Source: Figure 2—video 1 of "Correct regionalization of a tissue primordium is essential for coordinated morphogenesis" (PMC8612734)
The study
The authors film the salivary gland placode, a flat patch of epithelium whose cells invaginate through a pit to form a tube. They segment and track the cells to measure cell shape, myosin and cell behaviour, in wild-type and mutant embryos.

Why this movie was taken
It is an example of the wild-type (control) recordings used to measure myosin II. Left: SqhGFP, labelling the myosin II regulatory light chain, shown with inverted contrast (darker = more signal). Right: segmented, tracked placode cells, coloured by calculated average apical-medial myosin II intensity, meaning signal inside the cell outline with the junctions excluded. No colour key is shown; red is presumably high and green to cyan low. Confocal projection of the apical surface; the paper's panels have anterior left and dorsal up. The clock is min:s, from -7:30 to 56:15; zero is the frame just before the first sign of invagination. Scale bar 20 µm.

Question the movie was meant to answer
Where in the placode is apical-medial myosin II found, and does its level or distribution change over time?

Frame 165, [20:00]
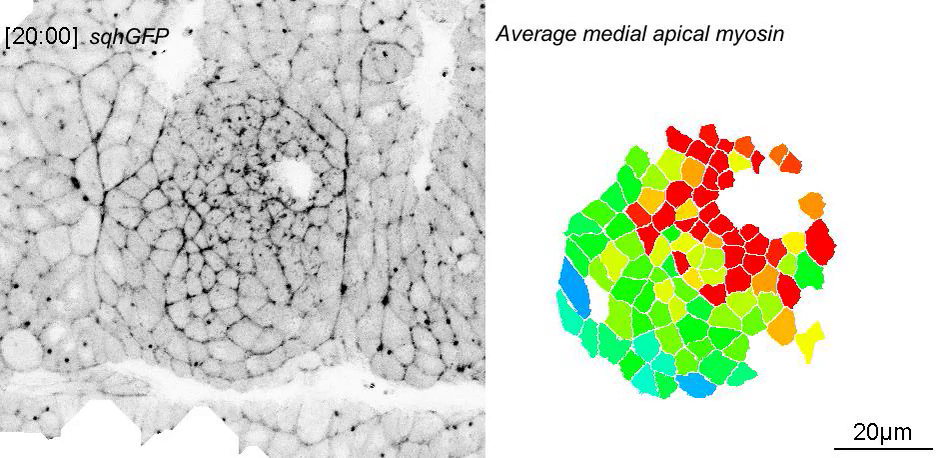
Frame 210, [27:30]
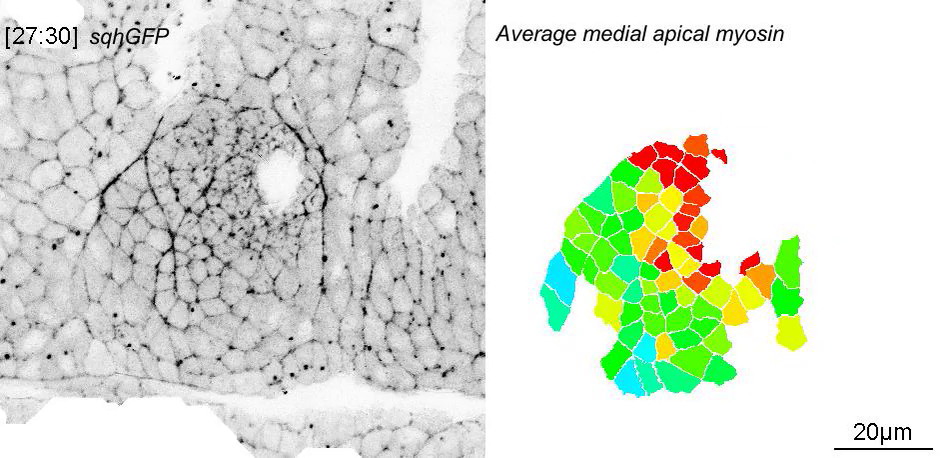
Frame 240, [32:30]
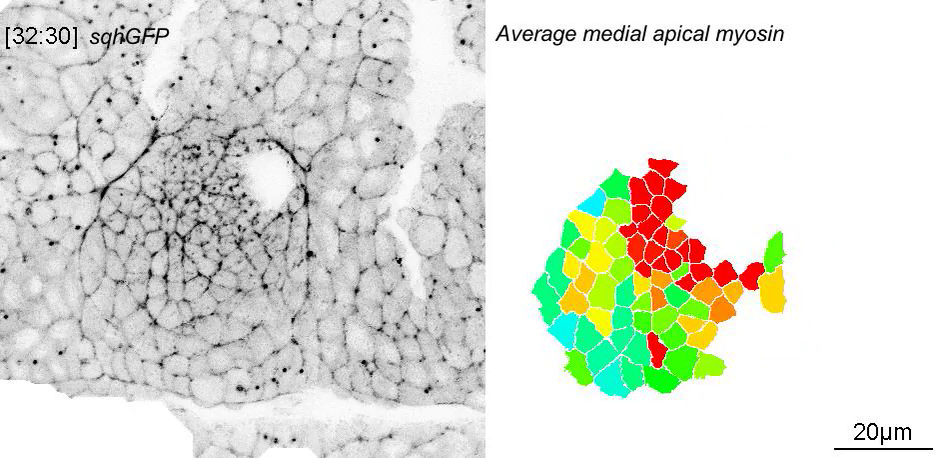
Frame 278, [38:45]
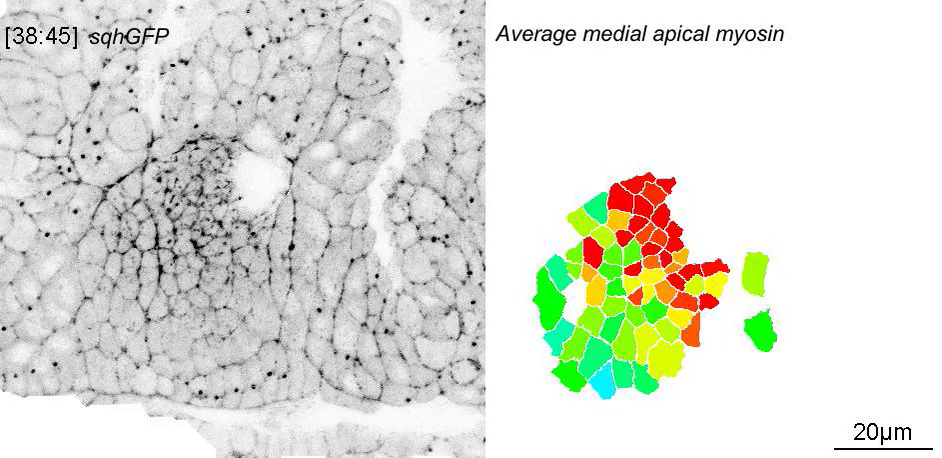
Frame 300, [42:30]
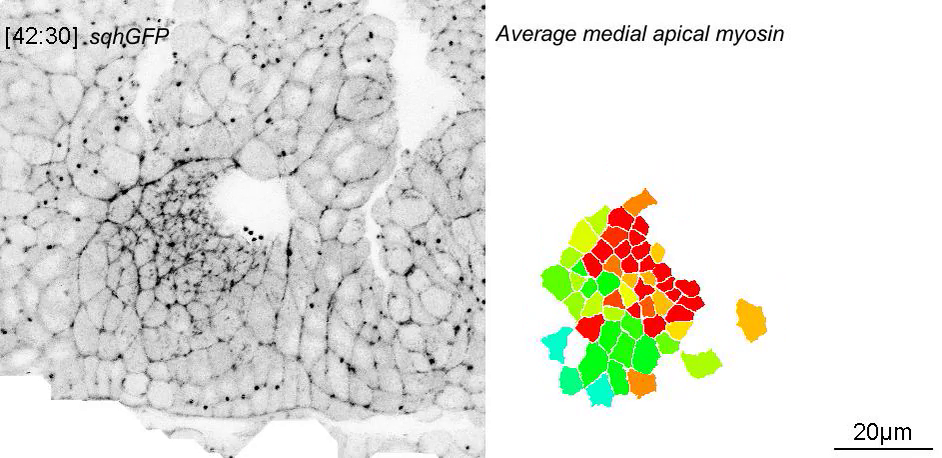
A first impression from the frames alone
A compact SqhGFP dot sits on the posterior cable for about 25 min, approaches the mouth, and at times marks a step in cable strength. Seen: a round, dense dot lies on the posterior cable from about 15:00–17:30 in every sampled frame to 42:30. Its separation from the ventral edge of the mouth shrinks from well over 10 µm to a few µm. Around 25:00–26:15 the cable is thick between dot and pit but faint ventral to the dot. Part of the approach comes from the mouth enlarging. Inference: the dot may be a trapped midbody remnant or a myosin-rich vertex serving as a natural landmark. It suggests that the cable segment shortens or is drawn toward the pit, instead of being a fixed hoop, and that tension or myosin may differ on either side of the dot.

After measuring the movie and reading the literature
A bright dot on the gland's shrinking border
In one fly embryo, a bright myosin-labelled speck, perhaps a leftover from a cell division, settles on the contractile border of the forming salivary gland and moves about 10 µm closer to the opening while that border shortens, a shortening that was already known.

The salivary gland placode is ringed by a myosin cable, and its cells sink through a pit at the dorsal-posterior corner. The first reader saw a SqhGFP dot on the posterior cable nearing the pit and asked whether it marks a shortening cable and a change in cable strength.

What could not be tested comes first. There is no midbody marker and no cut, so identity and tension are unknown. Automatic flow along the cable failed its check. The evidence is one dot in one embryo, with a weaker case in one of three myosin movies.

The dot is real and is one object, seen at every 75 s step to about 43:45. It is not a part of the cable: between about 1 and 14 min it lies posterior to it, up to about 3 µm away, touches it at 15-16 min, and is briefly off again at 36:15. The field has many compact spots, so a midbody is a fair guess, but this one is larger than most (1.1-1.3 against about 0.8 µm).

The approach is mostly real. From 17:30 to 35:00 the gap to the mouth's edge falls from 19.8 to 6.3 µm and to its centre from 22.1 to 11.6 µm, so about four fifths is not mouth growth. A ventral reference dot stays nearly still. By eye, the distance to the outer dorsal corner of the cable falls from about 32 to 17 µm between 16 and 32 min. The brightest stretch of cable keeps its spacing to the dot. This fits a cable that shortens and takes the dot along. Against it, spacing to an outer junction changes, so sliding remains possible. After 36 min the approach stalls.

The step in strength is much weaker than described. Within 4 µm of the dot, the pit side is brighter in 9 of 9 frames at 26-36 min, but in only 1 of 7 earlier. The cable is bright again 4-7 µm further ventrally, and over 10 µm the ratio is the same in all periods. It is a local dim gap on a gradient towards the pit, not two mechanical zones.

The source paper's passages and the figures opened do not discuss the dot, though Figure 2B shows it unmarked. Röper (2012) already reported that this cable shortens as cells invaginate through the dorsal-posterior pit, and that it is under tension. What is left is a natural landmark for a known process.

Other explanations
1. Only the mouth edge moves: against, centroid distance falls 10.5 µm and the Y-vertex distance halves. Excluded as the main cause; gives about a fifth.
2. Several dots: against, continuous 75 s track with steady strength. Doubtful join at 36:15-37:30. About 5%.
3. Myosin-rich cable vertex: against, off the cable at about 1-14 min and at 36:15. For: larger than other spots. About 10% (for instance a myosin clump of an outer cell).
4. Dot slides along the cable: for, off-cable excursions and changing spacing to an outer junction. Against, steady spacing to the bright stretch. About 25%; not excluded.
5. Whole-embryo drift: against, one ventral dot and the mouth centroid do not follow it. About 2%.
6. The dot divides the cable into two zones: for, 1-4 µm contrast in 9 of 9 frames at 26-36 min, largest at the dot. Against, reversed before 24 min, signal recovers 4-7 µm ventrally, no difference between periods over 10 µm. About 5%.

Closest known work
Nearest: PMC3562440 (Röper 2012; opened, a check, passages). Same: the placode's myosin cable shortened in parallel with invagination through the dorsal-posterior focal point, and ablation shows it is under tension. Left as new: only that a single dot can serve as a landmark on the cable, which is descriptive.
PMC6089598 (opened, a check, passages): circumferential mini-cables shorten inside the placode; boundary cable described. Not the boundary dot.
PMC8253823 (opened, a check, passages): placodal cells are post-mitotic; no midbody passage returned.
PMC7008249 and PMC10112930 (not opened, abstracts): regulation and strengthening of the boundary cable.
Searches for midbodies in fly epithelia or as flow markers gave no salivary placode report.

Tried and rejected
Optical flow failed its own check, leaving the dot at y=283 when it is at 239. Automatic linking of fiducial dots: nearly all tracks broke; only this dot and one ventral dot lasted. First cable path took a wrong branch ventral to the dot before 20 min, so its intensity ratios are discarded for checks. Automatic cable-offset readings often lock on to neighbouring lines and were checked by eye. Dot track after 43:45 discarded. In fig3-video1 the track before frame 293 is a weaker object and is discarded. My earlier wording of a real twofold step at the dot is withdrawn: it holds only within about 4-5 µm. Intensities come from an 8-bit display movie with the dot saturated.

